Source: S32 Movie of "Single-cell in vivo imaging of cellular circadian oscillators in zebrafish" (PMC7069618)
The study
The authors made a transgenic zebrafish line, Tg(nr1d1:VNP), in which the promoter of the clock gene nr1d1 drives a short-lived nuclear fluorescent protein (Venus-NLS-PEST), and used it to follow single cells in living larvae under different light conditions.

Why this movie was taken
It is the hourly recording of the pineal gland of one larva raised in constant darkness (DD), from 5.0 days postfertilization. Green is the VNP reporter; brighter nuclei mean more reporter. Two-photon imaging, dorsal view, larva mounted in agarose at about 28°C. The frame is a grid of 22 panels (rows of 6, 6, 6 and 4), one image stack per hour from circadian time CT3 to CT24, presumably ordered left to right, top to bottom. Playback most likely steps through depth in all stacks together, so time runs across panels, not along the movie (inferred, not stated). No clock or labels are visible in the frames supplied; z-step and scale are not given. The image is very dim.

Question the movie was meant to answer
In a larva raised in constant darkness, does reporter brightness in individual pineal cells change over the day, and how do cells compare with each other?

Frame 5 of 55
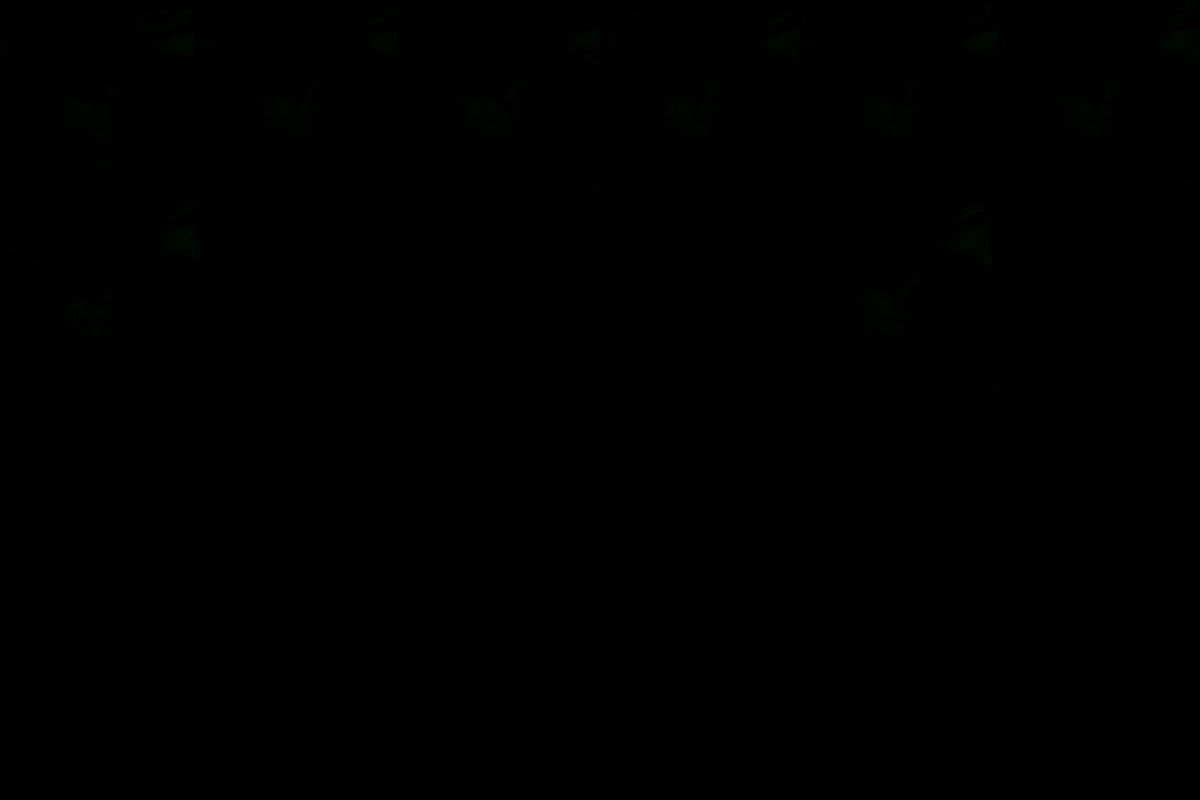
The pineal gland of this 5-day larva is a small dorsal midline organ rich in photoreceptor-like cells, which both sense light and run their own clocks. In vertebrate clocks generally, Clock–Bmal1 drives repressors including Per and Cry, and nr1d1 (Rev-erbα), which represses bmal1; delayed feedback makes nr1d1 transcription rise and fall daily. Here its promoter drives nuclear Venus. The PEST tag hastens its destruction, so a nucleus should dim soon after the promoter quiets, with some lag.

Light normally sets the phase of zebrafish cell clocks, and this larva has had no light–dark cycle. The hourly stacks therefore test whether its pineal cells oscillate together, oscillate out of phase, or barely oscillate; averaging the gland could confuse the last two.

For now the clock's state cannot be read. If the inferred order holds, the CT3–CT9 and CT13 panels show only faint, diffuse patches without distinct nuclei, which could be superficial tissue, autofluorescence or out-of-focus reporter. The other panels are essentially empty. Such all-or-none absence, returning at CT13 and lost again, probably reflects differences in imaged depth or stack extent, rather than every cell silencing nr1d1. Comparing cells requires resolved nuclei at matched depths.

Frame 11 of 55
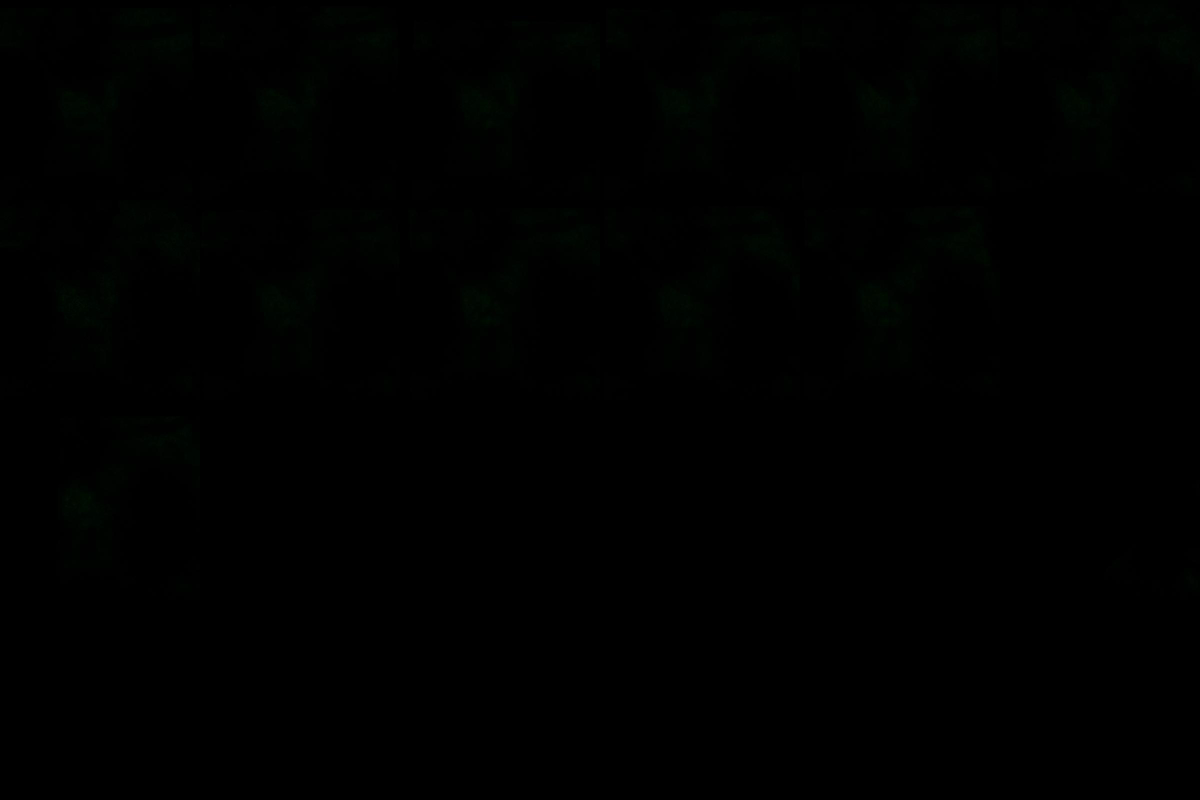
The pineal cells still reveal no clock phase, because no panel yet resolves individual nuclei. What has changed is how many hours contain tissue: if the inferred order holds, CT11 joins first, then CT10, then CT12, and finally CT15, while CT14 and nearly all of CT16–CT24 stay empty.

Clock cells switching on nr1d1 in turn would not produce this. Whole tissue outlines appear almost at once, out of hourly order, and CT15 fills in from one side. That fits stacks aligned after the larva or its mount shifted and tilted, so each hour enters the shared volume at a different depth. This strengthens the earlier suspicion that empty panels mean unsampled tissue, not silent promoters.

The filled hours share a similar faint midline patch, probably tissue over or at the top of the gland. Its similar dimness says nothing yet about rhythm: autofluorescence or blurred signal from many cells, in or out of phase, could look alike.

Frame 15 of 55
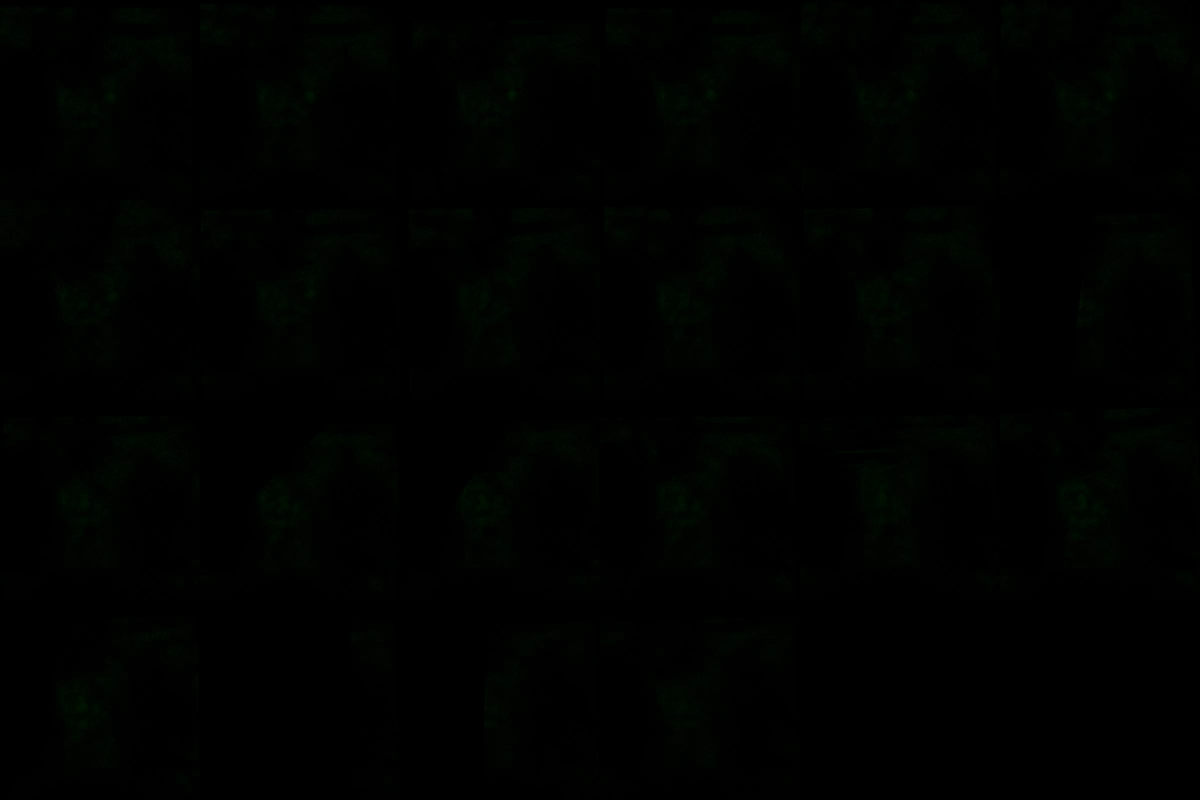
The pineal region now comes into view at nearly every hour, so the earlier blank panels cannot be read as silenced nr1d1. If the inferred order holds, tissue first fills CT20, then CT19, then CT18 and CT24, and finally CT16, CT17 and CT21. CT14 and CT23 are only partly filled, and CT22 barely. Straight or slanting edges cross intact anatomy, which fits tilted stacks entering the shared volume, not a wave of promoter activity.

The midline tissue is becoming mottled, and a compact brighter spot appears beside it at about the same position in CT3–CT10, nearly as strong in the last of those hours as in the first. This may be a first reporter-positive nucleus, although a persistent autofluorescent cell would look similar. From CT11 on, the same place is little or no brighter than the tissue around it. A promoter switching off would normally leave the reporter to fade over some hours, so so sharp a step suggests either a different plane or loss of the cell itself. Deeper sections must show whether those later hours contain the same cell.

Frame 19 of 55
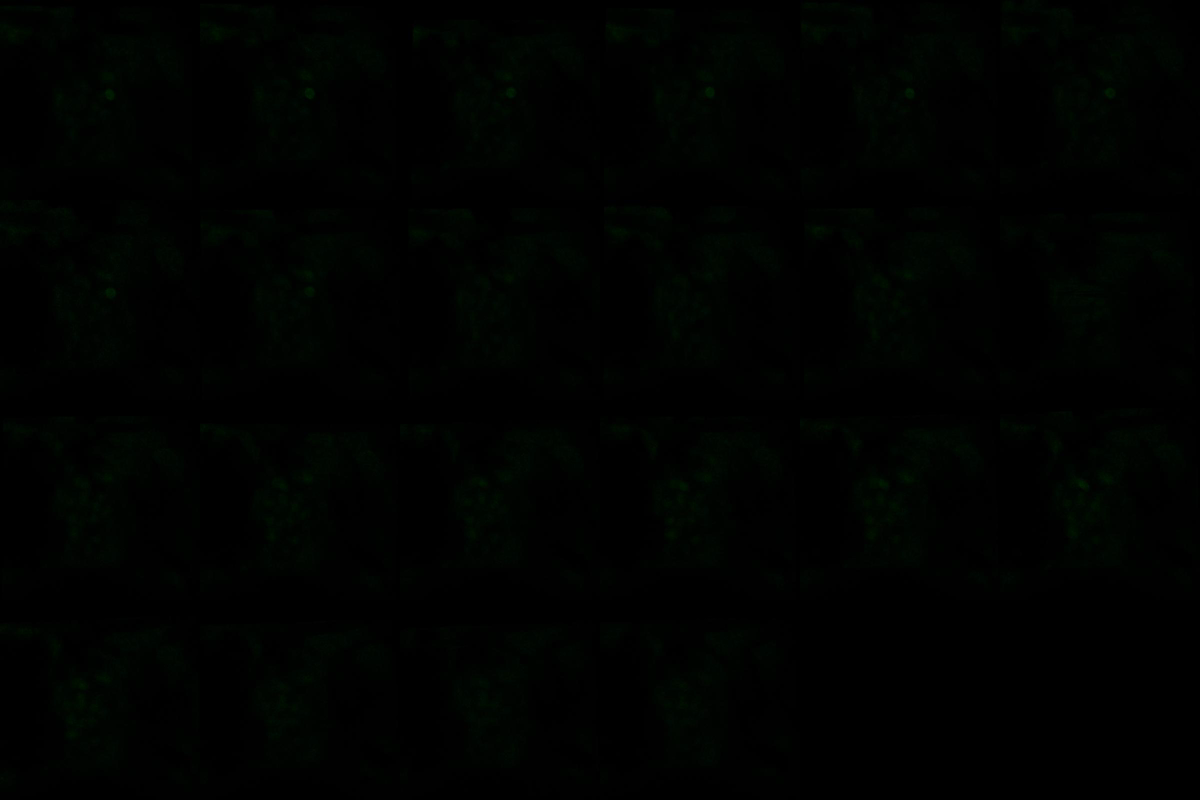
Single pineal cells can now probably be told apart, and one of them seems to be missing from the later hours. In CT3–CT10 the spot beside the midline tissue has sharpened into a compact, nucleus-sized body, almost equally bright throughout. Its fixed place suggests the same cell hour after hour; a concentrated nuclear reporter would look like this, although autofluorescence is not excluded.

At CT11 and every later hour it is absent. A depth mismatch is now a weaker explanation, because a dimmer spot just in front of it lies at the same depth and place before and after the change. Stacks that entered the volume late lack shallow tissue but need not be out of register here. A silenced promoter is also unlikely to explain a loss within one hour, since destabilised GFP elsewhere has a half-life of about 2–10 hours (PMC6359690). The cell may have died or moved away; the frames do not show which.

In about CT15–CT21 the midline tissue breaks into many small spots, a few of them stronger at the cluster's front edge around CT18–CT20, while CT22–CT24 look duller. Reporter levels thus differ between cells, but whether each level follows an hour or a depth is still open.

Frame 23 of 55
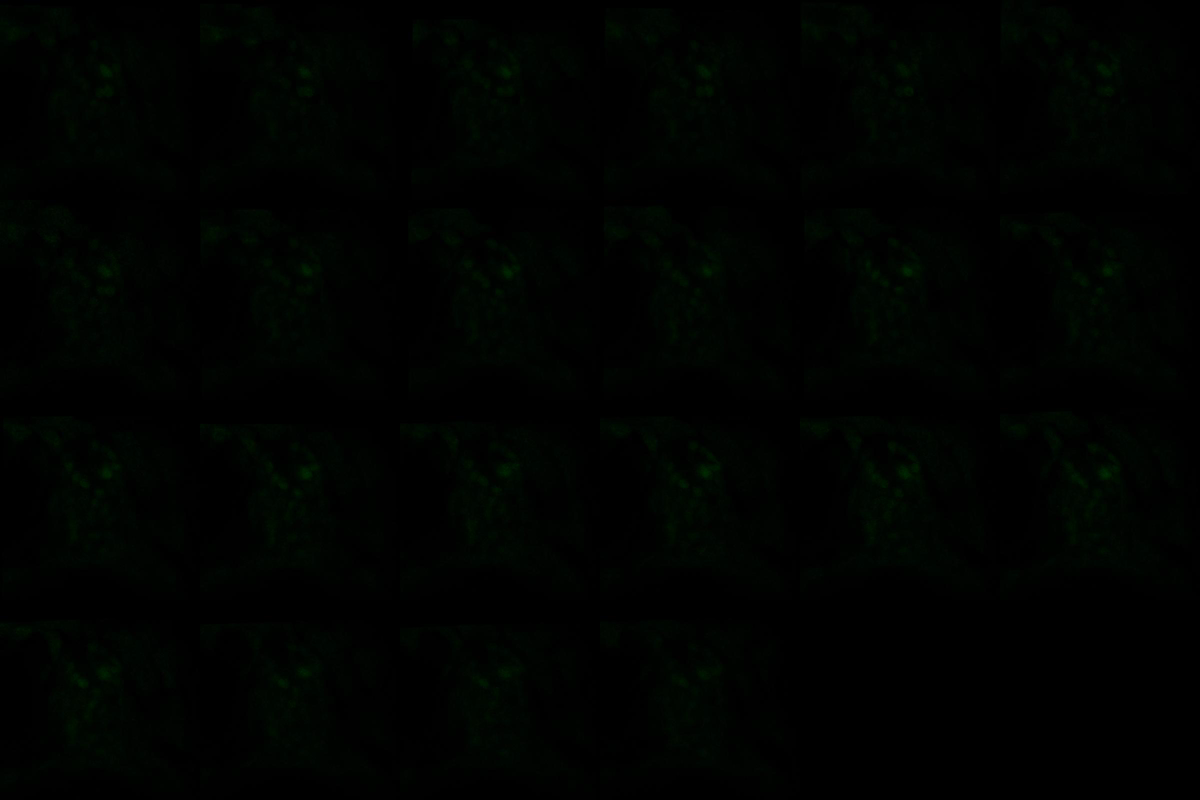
The pineal cells now share a spatial pattern across most hours, with one clear exception, and this weakens the idea that different cells take turns driving nr1d1. If the inferred order holds, a bright, nucleus-sized body lies at nearly the same place from CT3 to about CT21, and more weakly in CT22–CT24. It is probably one persistently reporter-positive cell.

The exception is the earlier round spot just behind it. In CT3–CT10 it now forms a side-by-side pair with a dimmer neighbour; from CT11 only the midline-side neighbour remains, in its old place. None of the sections so far brings the round body back at a later hour, so one cell was probably lost between CT10 and CT11. In several early hours its rim was brighter than its centre, which a healthy nucleus filled with reporter need not show. A dying cell, a phagocyte or another motile, autofluorescent cell could look like this, but nothing here identifies it.

In about CT11–CT20 smaller spots line a dark, oval space at the front of the cluster. They may be cells bordering a lumen or vessel, although reporter-poor cells would also leave a gap.

The shared front cell looks weaker in CT22–CT24, but the surrounding tissue is also duller in those hours, so depth or signal loss could explain part of this. Each cell's peak brightness through its full depth is the fairer comparison.

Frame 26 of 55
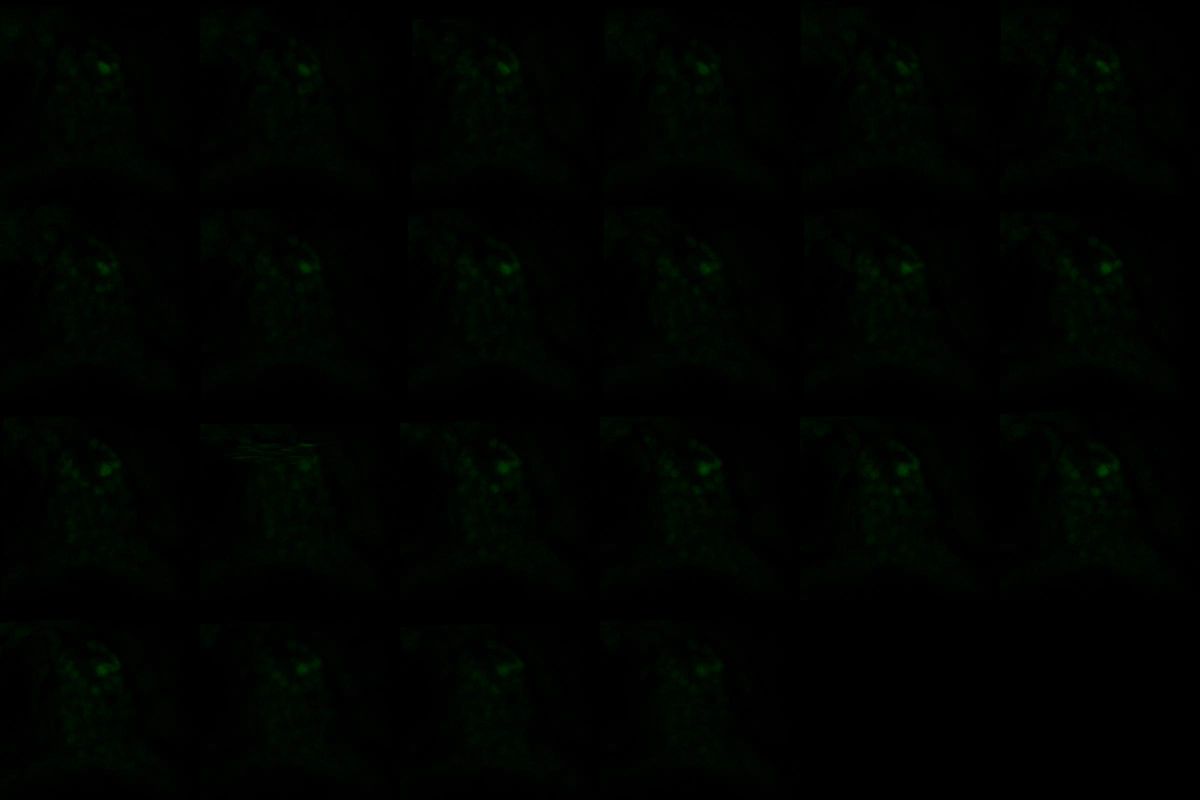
The brightest pineal cell still holds its reporter in every hourly stack, so the gland's main feature so far is a lasting difference between cells rather than cells taking turns. At this depth that nucleus is compact and strong in CT3–CT8. The round body behind it has now been passed through from top to bottom in CT3–CT10, and no section of CT11–CT24 contained it, which makes loss of that one cell more likely than a missed plane. The bright nucleus has also sharpened in CT22–CT24. Its earlier weakness in those late hours was therefore at least partly depth, although CT24 still looks duller, so a modest clock-driven fall remains possible.

Smaller spots now edge the dark oval space in many early stacks too, which favours a real anatomical space over a group of cells silent at certain hours. Behind it, the rest of the gland is a mosaic of dim, nucleus-sized spots, probably cells with low nr1d1 promoter activity.

At CT16 the bright cell vanishes for one section, then partly returns among sideways streaks. The larva probably twitched during scanning; the promoter did not switch off.

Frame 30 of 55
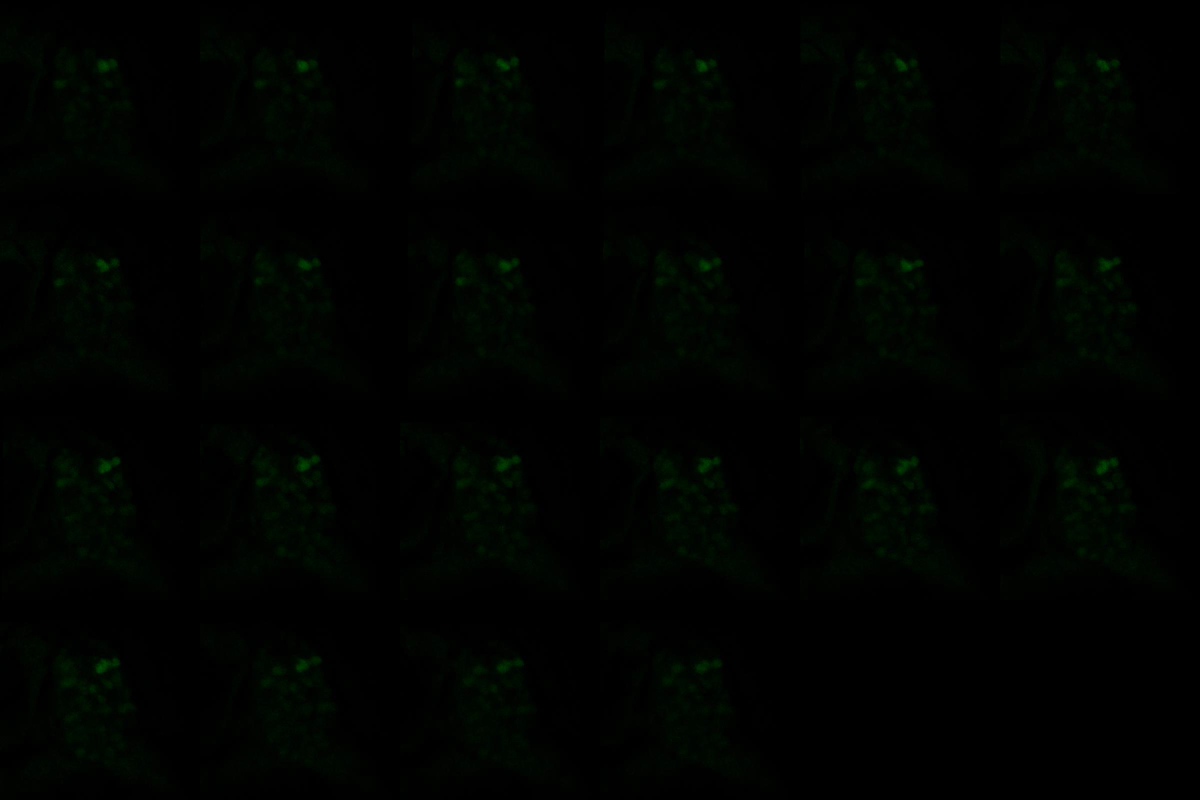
At least two adjacent cells, rather than one, make up the pineal gland's strongest reporter focus. Deeper in, a smaller nucleus-sized spot sharpens against the outer side of the bright body, and this pair recurs from CT3 to CT24, nearly level to CT21 and dimmer in the last hours. Their shared high level therefore looks like a lasting cell difference, perhaps of cell type or transgene expression.

Across the midline, another compact spot emerges in the early stacks, and a looser group lies there in many later ones. The dark oval space closes as the section passes beneath it. CT16 recovered its bright cells within a section, confirming that the larva moved rather than lost reporter.

The dimmer cells behind climb from about CT10 and are strongest in CT18–CT21, even with similar landmarks in view and the bright pair nearly unchanged. Many cells may thus raise nr1d1 promoter activity together without light cycles. Their fall at CT22 is less telling: it comes in a single hour and takes the bright pair down with it, as a loss of optical clarity would.

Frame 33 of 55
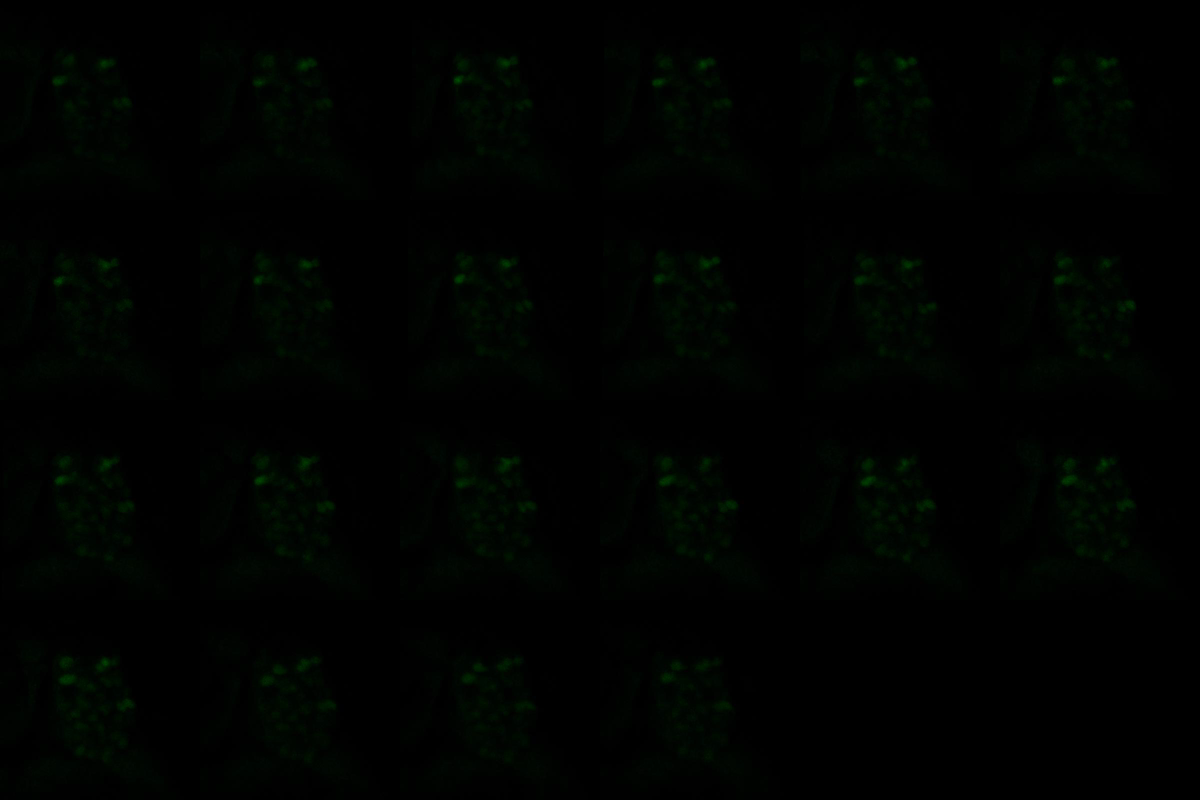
The front of the pineal gland now shows strong reporter cells on both sides of the midline, so the earlier pair no longer stands alone as the strongest focus. That pair weakens and breaks into smaller spots as the section leaves it. Across from it, two compact bodies sharpen at nearly every hour, and the one just behind the front edge is already bright in CT3–CT8. Farther back, on the first pair's side, another edge cell is already distinct in CT3–CT8, stronger in CT14–CT21 and weaker again in CT22–CT24.

The interior cells rise more steeply over the same hours and are now resolved as many separate nuclei in CT14–CT21. Because the front cell is bright early while these cells are dim, a uniform loss of signal cannot easily explain their rise. Many cells may therefore share a slow increase in promoter activity, with bright front cells changing less, although tilt could still contribute. The drop from CT21 to CT22 dims bright cells, dim cells and the tissue behind the gland together, so optics probably account for much of it.

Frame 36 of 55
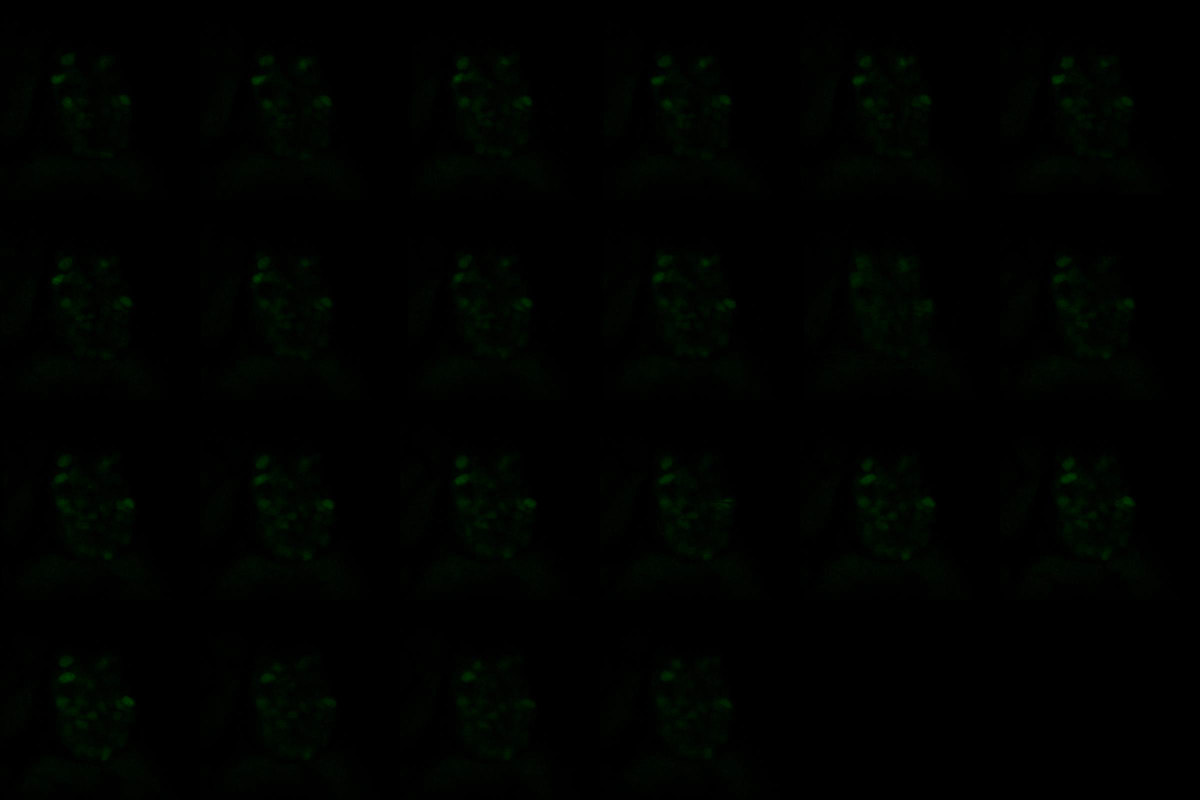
The pineal gland's edge cells again look like stable high expressers. The edge cell on the first pair's side is now compact and bright in CT3–CT8 as well as later; at each hour's brightest section so far it is only about a quarter stronger by CT15–CT21, so part of the larger contrast in shallower sections was depth. The first front pair has largely faded as the section leaves it, while the two front cells across the midline persist at most hours.

The interior cells keep the better case for a shared change. In CT3–CT8 only a few sharpen, mainly toward the front, and the rear stays dim; in about CT15–CT21 many separate nuclei fill the gland to its rear margin, and CT22–CT24 are duller. The same depth caution applies, because those dim early cells may yet sharpen deeper down.

CT13 blurs as a whole and CT18 streaks at its edge cell, probably because the larva moved; neither is a loss of reporter.

